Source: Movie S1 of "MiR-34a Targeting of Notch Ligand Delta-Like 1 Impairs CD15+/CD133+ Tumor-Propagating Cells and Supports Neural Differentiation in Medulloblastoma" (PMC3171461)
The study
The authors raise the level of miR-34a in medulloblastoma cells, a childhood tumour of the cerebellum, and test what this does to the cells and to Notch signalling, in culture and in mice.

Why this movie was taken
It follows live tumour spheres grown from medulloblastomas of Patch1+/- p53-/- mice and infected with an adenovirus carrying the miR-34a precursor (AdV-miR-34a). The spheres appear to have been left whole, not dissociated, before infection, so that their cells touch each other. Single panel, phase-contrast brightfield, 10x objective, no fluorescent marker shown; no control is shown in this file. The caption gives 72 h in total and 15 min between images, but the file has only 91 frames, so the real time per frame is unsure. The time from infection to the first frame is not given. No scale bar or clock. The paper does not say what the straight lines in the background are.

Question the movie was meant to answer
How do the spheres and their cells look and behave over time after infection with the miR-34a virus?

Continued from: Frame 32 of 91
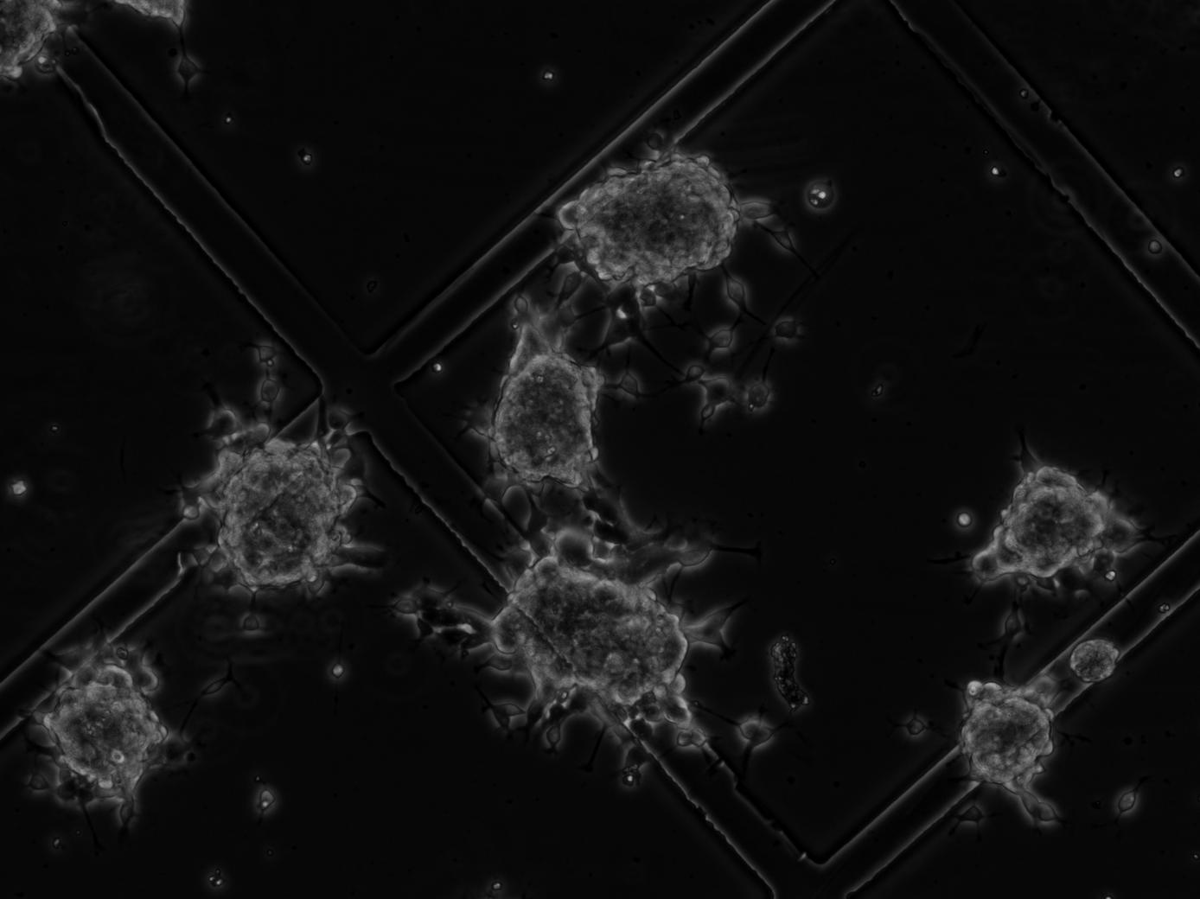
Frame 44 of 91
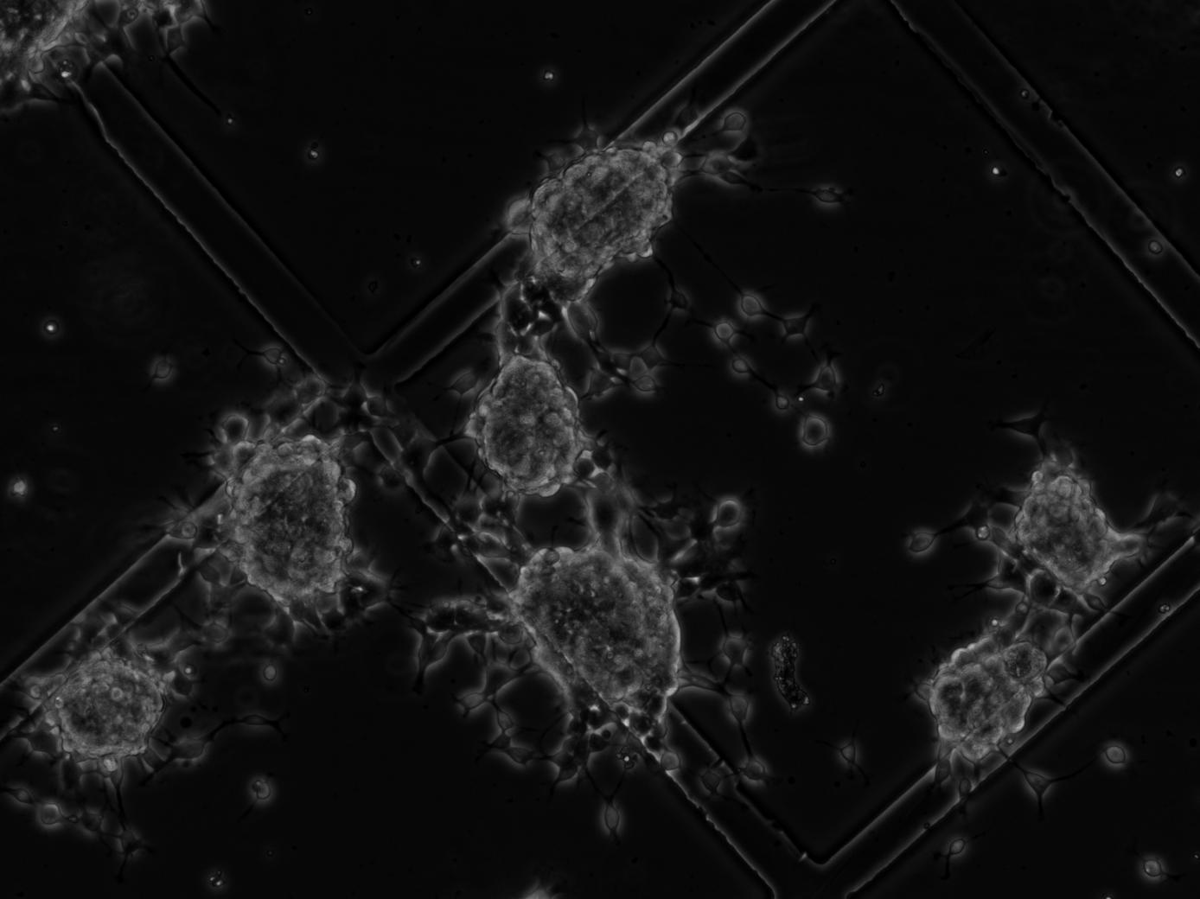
The outer cells now knit the spheres into a tissue-like network, and bridges that earlier moved only cells begin to move and reshape whole spheres. Cells from the upper body and the oval meet by about frame 38; the upper body then slides sideways into line with the oval, its lower end drawn into the bridge while cells anchor its opposite end. Actomyosin tension, passed on through cell-cell contacts, probably stretches it from both ends.

The tiny sphere without outgrowth touches its neighbour by frames 36-37 and by frame 44 is pressed into its side as a distinct lobe, probably reeled in by the neighbour's cells. Adhesion thus stays functional even as cells disperse. Spread cells also fill the space between this neighbour and the right-hand sphere.

A cell strand links the left-hand fused body to the large fused body by frame 38 but looks thin or interrupted by frame 44, so bridges remodel. Beyond the upper body, free cells travel farther while keeping long processes, as granule neurons can. Cores remain compact, with no general breakup; differentiation remains unproven.

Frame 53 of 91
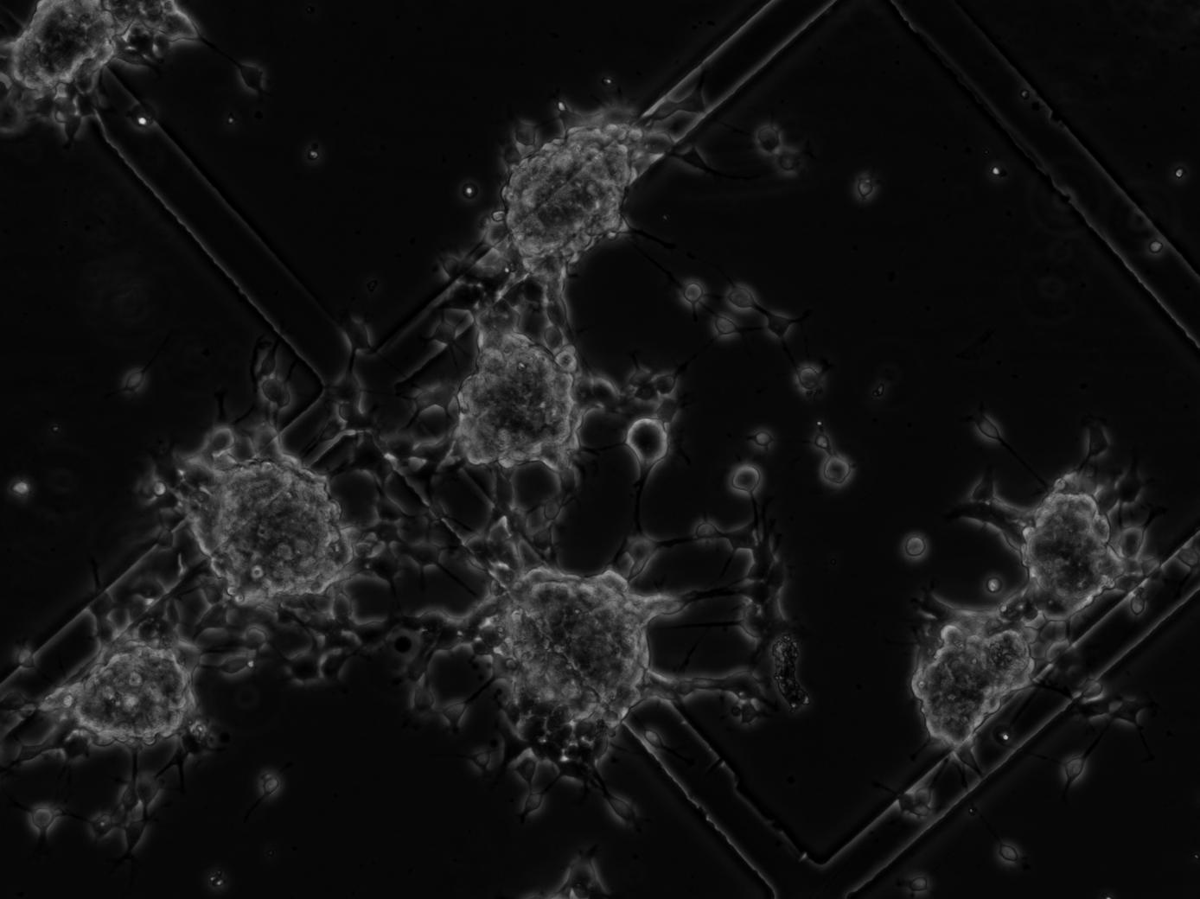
The network is now under tension and remodelling: some links thicken and pull spheres together while others give way. The oval moves away from the large fused body and slightly closer to the upper body, their junction filling into a broader neck of cells. Beside it, a strand from the upper body thins, breaks and recoils to a spike by frames 50-51, as a stretched, probably actomyosin-loaded, link would. The right-hand pair and the two left spheres also draw closer, and cells rebuild the interrupted link to the fused body.

That body extends long, straight, nearly parallel processes to a row of cells, probably bundled neurites or tethers paid out as cells migrate. This strengthens the resemblance to granule neurons without proving differentiation or Notch loss.

Below the oval, a bridging cell or small group rounds up by frames 50-53 but keeps a thin process; this could be lost grip, mitosis or swelling. The tiny sphere remains a distinct lobe of its neighbour. Cores remain compact.

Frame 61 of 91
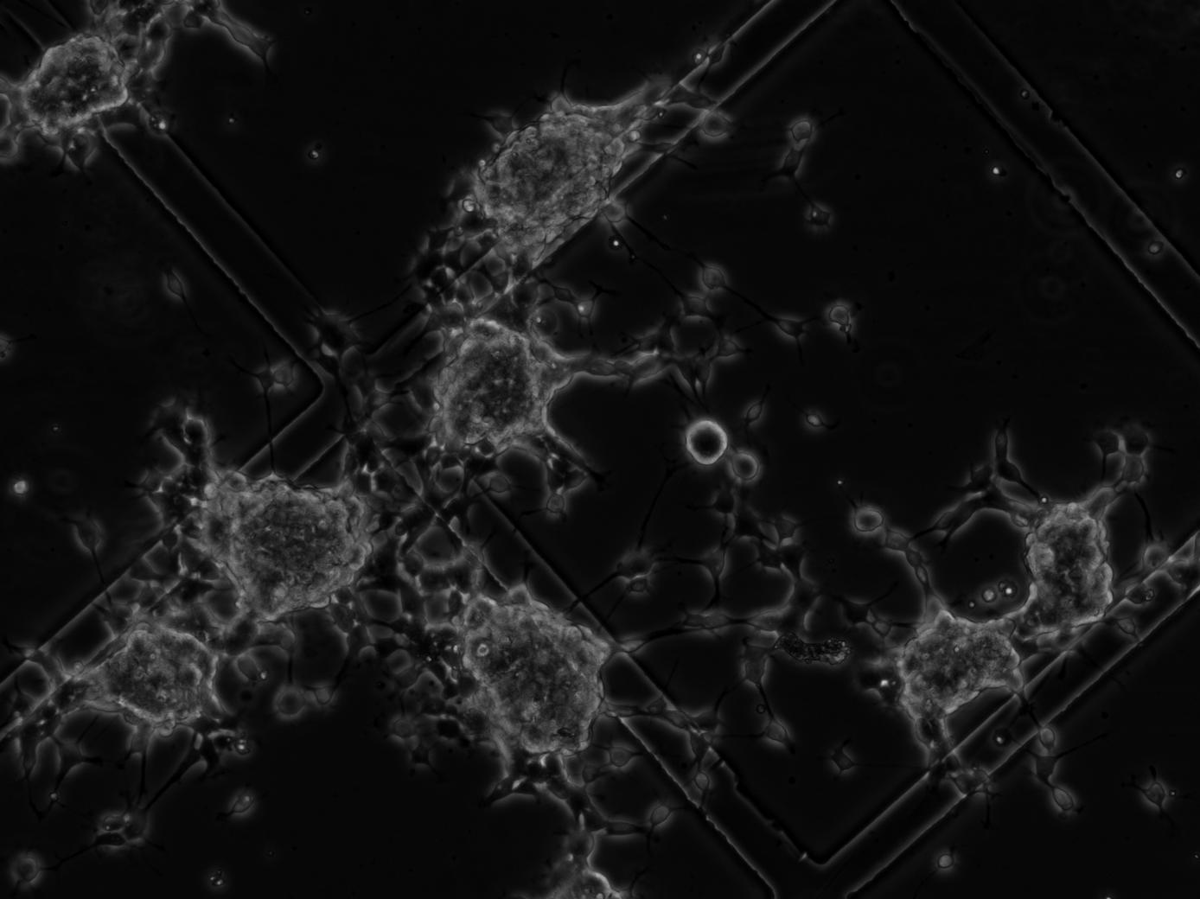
The network's tension is redistributing: as some links thin or fail, others pull the spheres into a new arrangement. A thin straight process of the large fused body breaks from its rim by frames 56-57, and its stout upper process draws down to a slender strand of cells that still holds at frame 61. The body meanwhile shifts toward the left-hand sphere, which moves to meet it. The cells at the far ends spread toward the right-hand pair, probably because their contacts with one another now outweigh those with the fused body.

The oval also shifts left, farther from the fused body, and its side cells draw out into a long arm that joins the free-cell network by frame 60. Adhesion under traction would explain this, though neurite bundling could contribute. Below the fused body, a cell chain reaches another cluster.

The tiny sphere's lobe is no longer distinct, so its merger now looks complete. The rounded bridging cell or group has stayed round since about frame 50, and its size holds steady from frame 54. It moves several cell widths but stays moored by thin processes, which makes free floating, ongoing swelling and ordinary mitosis all unlikely; a compact clump of cells or mitotic arrest remain possible. Cores stay compact.

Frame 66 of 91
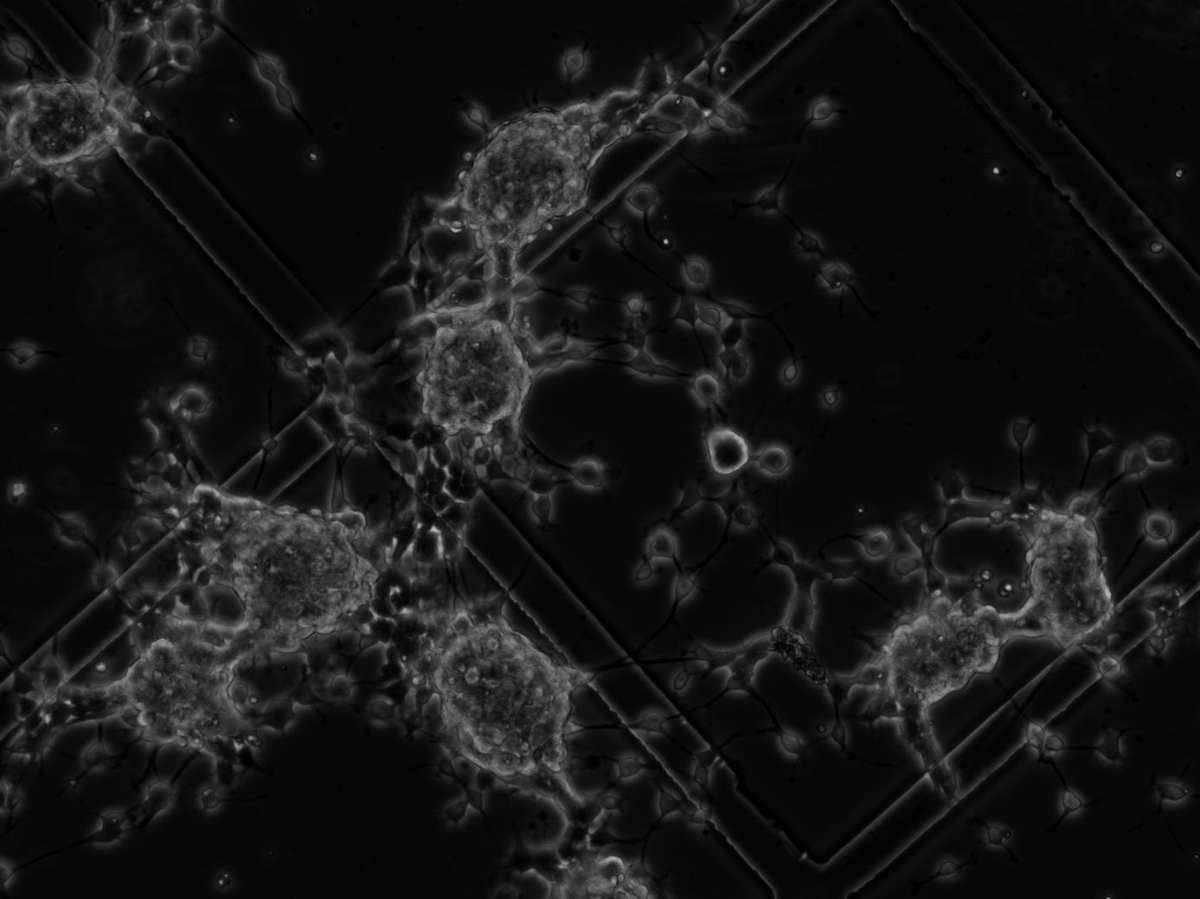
The network is now contracting around its strongest contacts. The two left spheres join along both sides of a gap by about frame 63, enclosing a rounded patch without cells that shrinks slightly afterward. Cells bordering it are probably pulling and extending adhesion around its edge, so this fusion starts through bridging cells rather than broad rim contact.

Spread cells between the oval, the left pair and the large fused body gather into dense cords as the fused body moves closer to the left pair. The sheet between the upper body and the oval similarly narrows to a few strands, while the upper body rounds up: cohesion and contractility probably outweigh grip on the dish there.

Elsewhere links are pulled thin: the right-hand pair draws apart to a slender neck, and the oval's long arm loses bulk as nearby free cells spread apart, still bearing processes. Its cells probably migrated outward. The rounded bridging cell or group stays round beside a smaller neighbour; its fate remains unclear. Cores remain cohesive.

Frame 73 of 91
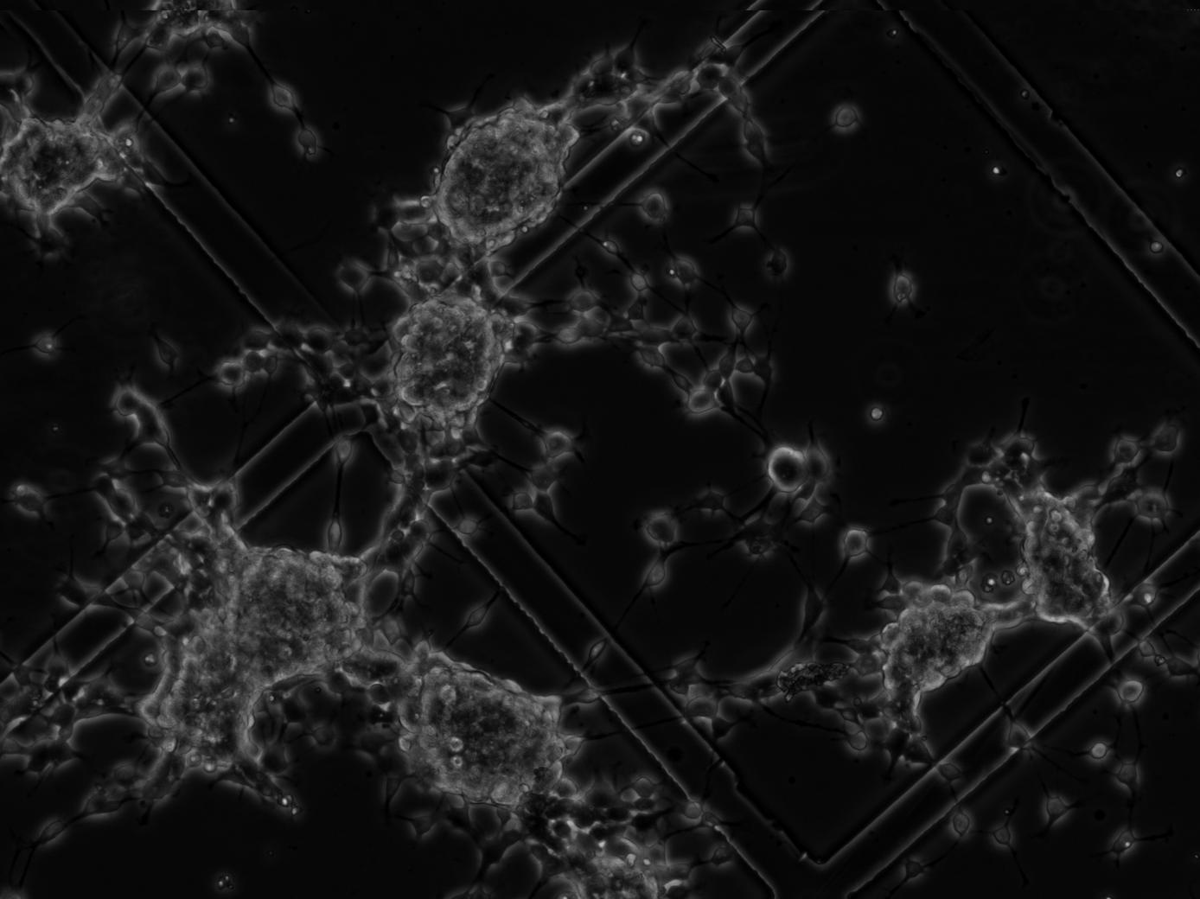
Contraction around the strongest contacts now finishes the left-hand fusion: the cell-free patch shrinks and disappears by about frame 68-69, and by frame 73 the two spheres are one body with only a broad inner bend. Bridging cells started this merger, but adhesion and cell rearrangement probably complete it, as in the early fusions.

The dense cells between this body and the oval thin into a smooth, arched cord by frames 71-73, while a shorter bridge joins the body to the large fused one. Concave margins between anchored corners suggest actomyosin tension balanced by attachment. The upper body and oval also move closer.

A thin process above the left body serves as a track between sphere and network. A spindle-shaped soma leaves the rim at frames 66-67 and slides up to the free cells by frame 69; granule neurons also translocate their somata after a process is laid down (PMC5331215). A second spindle-shaped soma becomes distinct by frame 71, but it holds still on the dish while the rim retreats, so it is exposed rather than migrating. The long-rounded cell or group shifts but stays round among spread neighbours, its fate unresolved. Other cells still carry processes and cores remain cohesive, so there is no general death, though differentiation remains unproven.

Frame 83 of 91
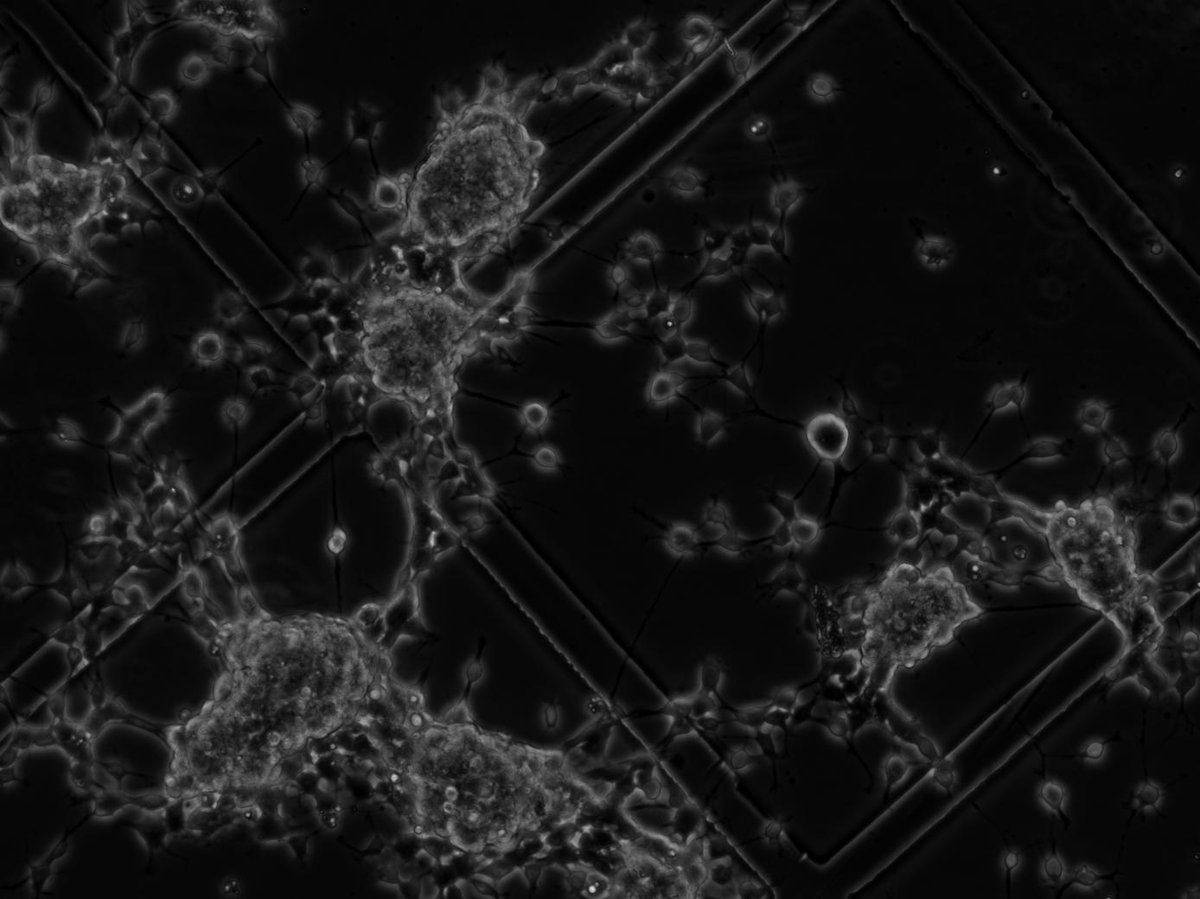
The main mass repeats its bridge-first fusion: cells fill the angle between the left body and the large fused body, and both contract toward this contact. Their bridge starts as a short link, gains a loose mesh of cells by frames 75-76, and by frame 83 is a broad sheet, though both outlines remain separate. Adhesion and traction probably outcompete the pull from the oval, so the left body's upper rim withdraws and the cord to the oval stretches into a thinner arch.

The thin process above this body carries traffic from the network. Its lower soma reaches the rim by about frames 75-76. A second soma slides down from frame 73, then stops short of the rim at frame 79 and looks rounder and brighter. A third, slender and spindle-shaped, appears above it at frame 81, meets it side by side at frame 82, and the two overlap at frame 83. These are true translocations, as in granule neurons, but do not prove differentiation.

The right-hand pair separates until only a thread spans the old neck, while spread cells above keep it linked. The long-rounded cell or group keeps its size and its processes, so nothing shows it swelling. Other cells keep processes and cores stay compact.

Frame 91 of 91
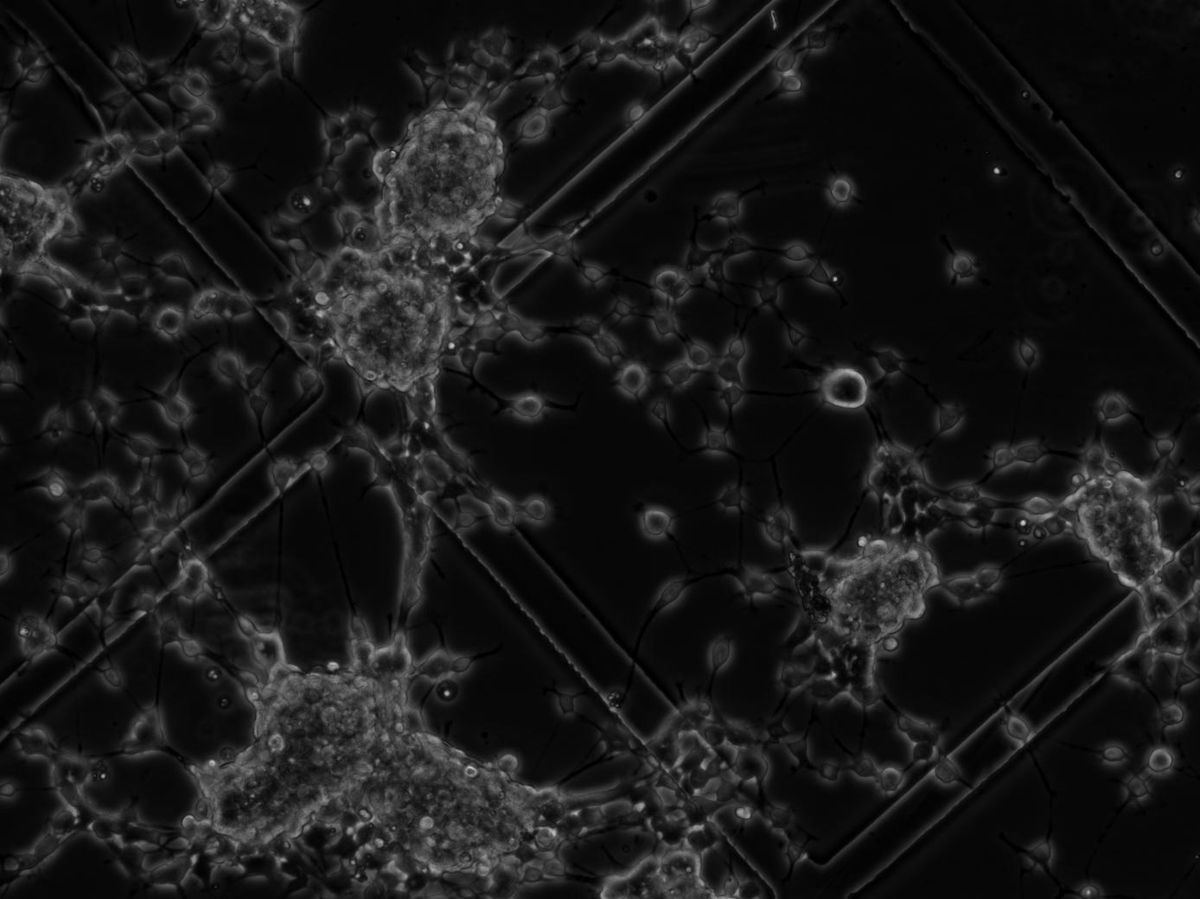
Migrating tumour cells now pass one another on a single process while their spheres merge. Above the left body, the rounded soma and the spindle-shaped one that met it overlap at frames 83-84 as one bright body, then lie end to end at frames 85-86 with the rounded soma above and the spindle below. They part in opposite directions: the rounded cell joins the free-cell network above and the spindle reaches the rim by about frames 89-90. Two cells entered this encounter and two left, each apparently keeping its shape, so it is an exchange of places rather than a division. Cells can thus travel both ways along such a track, as adhesive, crawling cells would, and whether any of them still cycle is not shown here. Whether they received the virus is unknown.

The left and fused bodies complete their bridge-first fusion as cells fill the cleft. Their combined mass draws away from the oval, straightening the arched cord, probably under tension, while the upper body and oval come together. The long-rounded cell or group keeps its size and stays moored by several processes. The movie ends with cohesive cores, a living migratory network and no general death; without a control, miR-34a's contribution remains unresolved.

